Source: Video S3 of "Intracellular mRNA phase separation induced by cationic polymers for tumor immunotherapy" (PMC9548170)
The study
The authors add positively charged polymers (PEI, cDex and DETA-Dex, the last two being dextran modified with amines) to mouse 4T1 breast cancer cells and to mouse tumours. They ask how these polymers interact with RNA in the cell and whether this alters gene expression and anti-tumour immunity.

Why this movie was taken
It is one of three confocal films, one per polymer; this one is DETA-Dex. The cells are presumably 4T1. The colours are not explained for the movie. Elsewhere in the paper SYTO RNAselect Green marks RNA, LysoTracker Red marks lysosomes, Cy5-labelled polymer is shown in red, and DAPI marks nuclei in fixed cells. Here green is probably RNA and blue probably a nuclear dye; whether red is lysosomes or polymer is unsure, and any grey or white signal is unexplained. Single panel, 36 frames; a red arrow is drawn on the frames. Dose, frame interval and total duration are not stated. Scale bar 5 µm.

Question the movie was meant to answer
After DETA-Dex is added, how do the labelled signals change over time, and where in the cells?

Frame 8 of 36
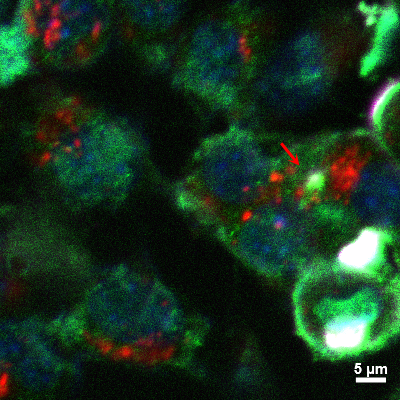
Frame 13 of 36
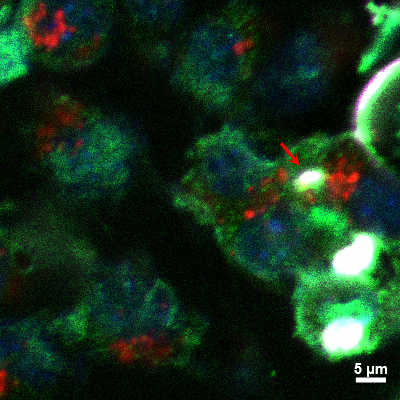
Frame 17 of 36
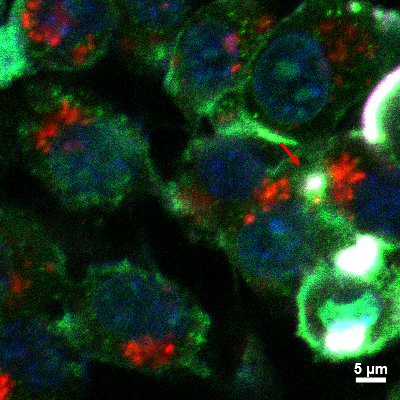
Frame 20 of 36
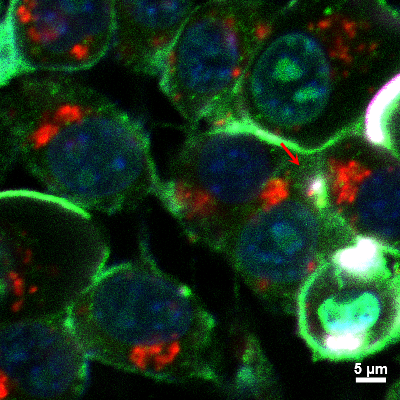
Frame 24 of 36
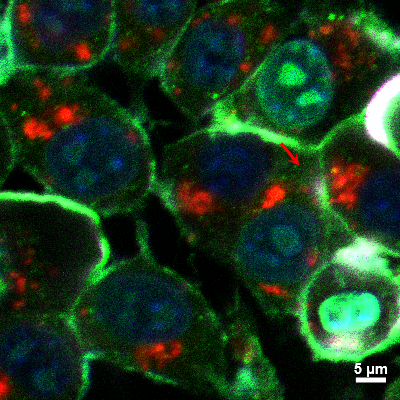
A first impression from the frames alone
Composition follows a one-way loop: RNA signal enters first, and the fourth signal outlasts it as a diffuse smear. Seen: the body begins with RNA-channel signal, then gains a fourth-signal core that spreads over it. On the way out, a greyish smear remains with little RNA signal. Inference: reversal of a focal shift through an unchanged object should retrace the same mixture, so a change in composition is possible, such as RNA degraded or displaced while polymer stays. Polycations are known to bind RNA through phosphates, and charge-driven condensates can dissolve when charge balance changes. Early saturation of the RNA channel and a tilted, heterogeneous aggregate remain alternatives.

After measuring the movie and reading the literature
RNA-stain signal appears before polymer, fades with it
In one polymer-treated cell (1 spot), RNA-stain signal appears a frame or two before polymer signal but both then fade in a steady proportion, while cells elsewhere in the film shrink and regrow in step as if the focus had moved, so the film does not show RNA being lost while polymer stays.

The arrowed body in the DETA-Dex film was said to trace a one-way loop: RNA stain first, polymer later, polymer last to leave. The first half holds, for one body; the second does not.

What could not be tested comes first. There is no z-stack, no focus record and no unsaturated raw data, so the cause is inferred.

The paper's Fig. 2i shows polymer as magenta, and prints a still that looks like about frame 8 of this film. Magenta adds to red and blue, so blue above background measures polymer and green measures RNA stain. Red and blue do move together in the body.

On entry the RNA-to-polymer ratio falls from 7.5 to 1.3 over frames 6 to 9 and is about 1 at the clipped plateau. At matched low polymer levels (30-60), RNA stain is 1.4 to 2.2 times higher on the rise than on the fall. The excess sits in frames 7 and 8, in 10 of 10 measuring choices; by frame 9 the entry is back at or near the exit line.

On exit the ratio is level or slightly rising in 10 of 10 choices. The grey smear holds about as much RNA stain as polymer; it lies beside a green cell border. So loss of RNA with polymer left behind is not supported. No extra lysosome signal is seen in the fading body, a weak test because lysosomes lie near.

Controls are mixed. Two large aggregates show little loop (0.89-1.05), but only at levels where the body's own loop is small, about 1.2; a third site shows 1.12-1.20 in the same direction, and 31 tiles scatter from 0.75 to 1.24. They do not single out the body. In the PEI film arrival order is mixed and the arrowed aggregate stays. In the cDex film entry is missed; one of two droplets loses green faster, during a whole-frame fall in green.

The likely cause is the optical section. In six of six regions away from the body, cell sections are smallest at frames 13 to 16, when the body is brightest. Against this, the correlation is weak in two regions, mixed over the whole film, and only -0.26 for lysosome area. Focus alone would retrace, so movement or tilt must be added; the body does move about 15 pixels. Cell rounding would look alike.

The nearest paper is the source, which reports colocalisation and later loss but no such ratio in the text and figures I saw; supplementary images could not be opened. A real two-frame RNA lead remains possible; a focal artefact is the better reading, at about 60%.

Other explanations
1. Real sequence at entry: RNA-rich material gathers first, polymer fills it, then the body disperses at fixed composition. About 25%. FOR: excess in 10 of 10 measuring choices, and clipping makes it a lower bound; peaks about 2 px apart at f7; 1 other site, a rim at (130,372), is also green-rich at f9 (221 vs polymer 80) before the channels equalise. 75% of new pixels are RNA-first, a count biased by the brighter green channel. AGAINST: 1 body, 2 frames; no fixed order in PEI.
CONTROL IS WEAK: two large aggregates give rise/fall 0.89-1.05 at polymer 140-200, against about 1.2 for the body at a similar fraction of its peak; they never fade to the low levels where the body's loop is large. A third site (280,352) gives 1.12-1.20 at levels 60-100, the same direction as the body. Of 31 tiles on aggregates, at half height, 15 are below 0.95, 9 within 0.95-1.04, 7 at 1.05-1.24. So departures in both directions occur and do not single out the body.
2. RNA degraded or displaced while polymer stays. About 5%. AGAINST: level exit ratio. FOR: 1 of 2 cDex droplets, confounded.
3. Saturation or display alone. About 10%. AGAINST: single-valued for a uniform object. FOR: area means of patchy, clipped pixels are not strictly single-valued.
4. Lysosomal digestion: not seen; red equals polymer at the exit peak (112 vs 110 at f24, 85 vs 84 at f26). Weak, as lysosomes lie near by.

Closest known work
PMC9548170 (source, opened): nearest. Same film; RNA and polymer colocalise and droplets later vanish. Left over: a two-frame RNA-stain lead and a level exit ratio in one body.
PMC13352621 (opened, passages): cationic peptides form reversible coacervates with RNA in nucleoli of living cells and dissolve on peptide withdrawal. Differs: nucleolar, liquid-like; no RNA-versus-peptide loop in the passages read.
PMC6607116 (opened, passages): pyridylthiourea-PEI carrier for delivered siRNA said to disassemble in endosomes; no two-colour time course in the passages read.
PMC10777345, PMC9098875 (not opened; openings only): coacervates and their RNA content.
Seven searches returned no report of this loop; that is not proof of absence.

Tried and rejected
First ROI cut off the top of the body; redone with a tracked disc. Onset-lag maps demoted: unequal gain and clipping bias them to RNA-first. Fixed-pixel traces loop too, but mix in movement. In a check fall values for the two large aggregates below the lowest level they reach (ratios 0.48-0.96 at the low levels) are extrapolation and unused, as is the body rise at polymer 10. My first claim that the large aggregates rule out a general loop was withdrawn: they do not reach comparable low levels and a third site loops the same way. Single-region focus proxy replaced by six regions, three thresholds and a shift test. cDex as support for polymer outlasting RNA: 1 of 2 droplets, confounded.

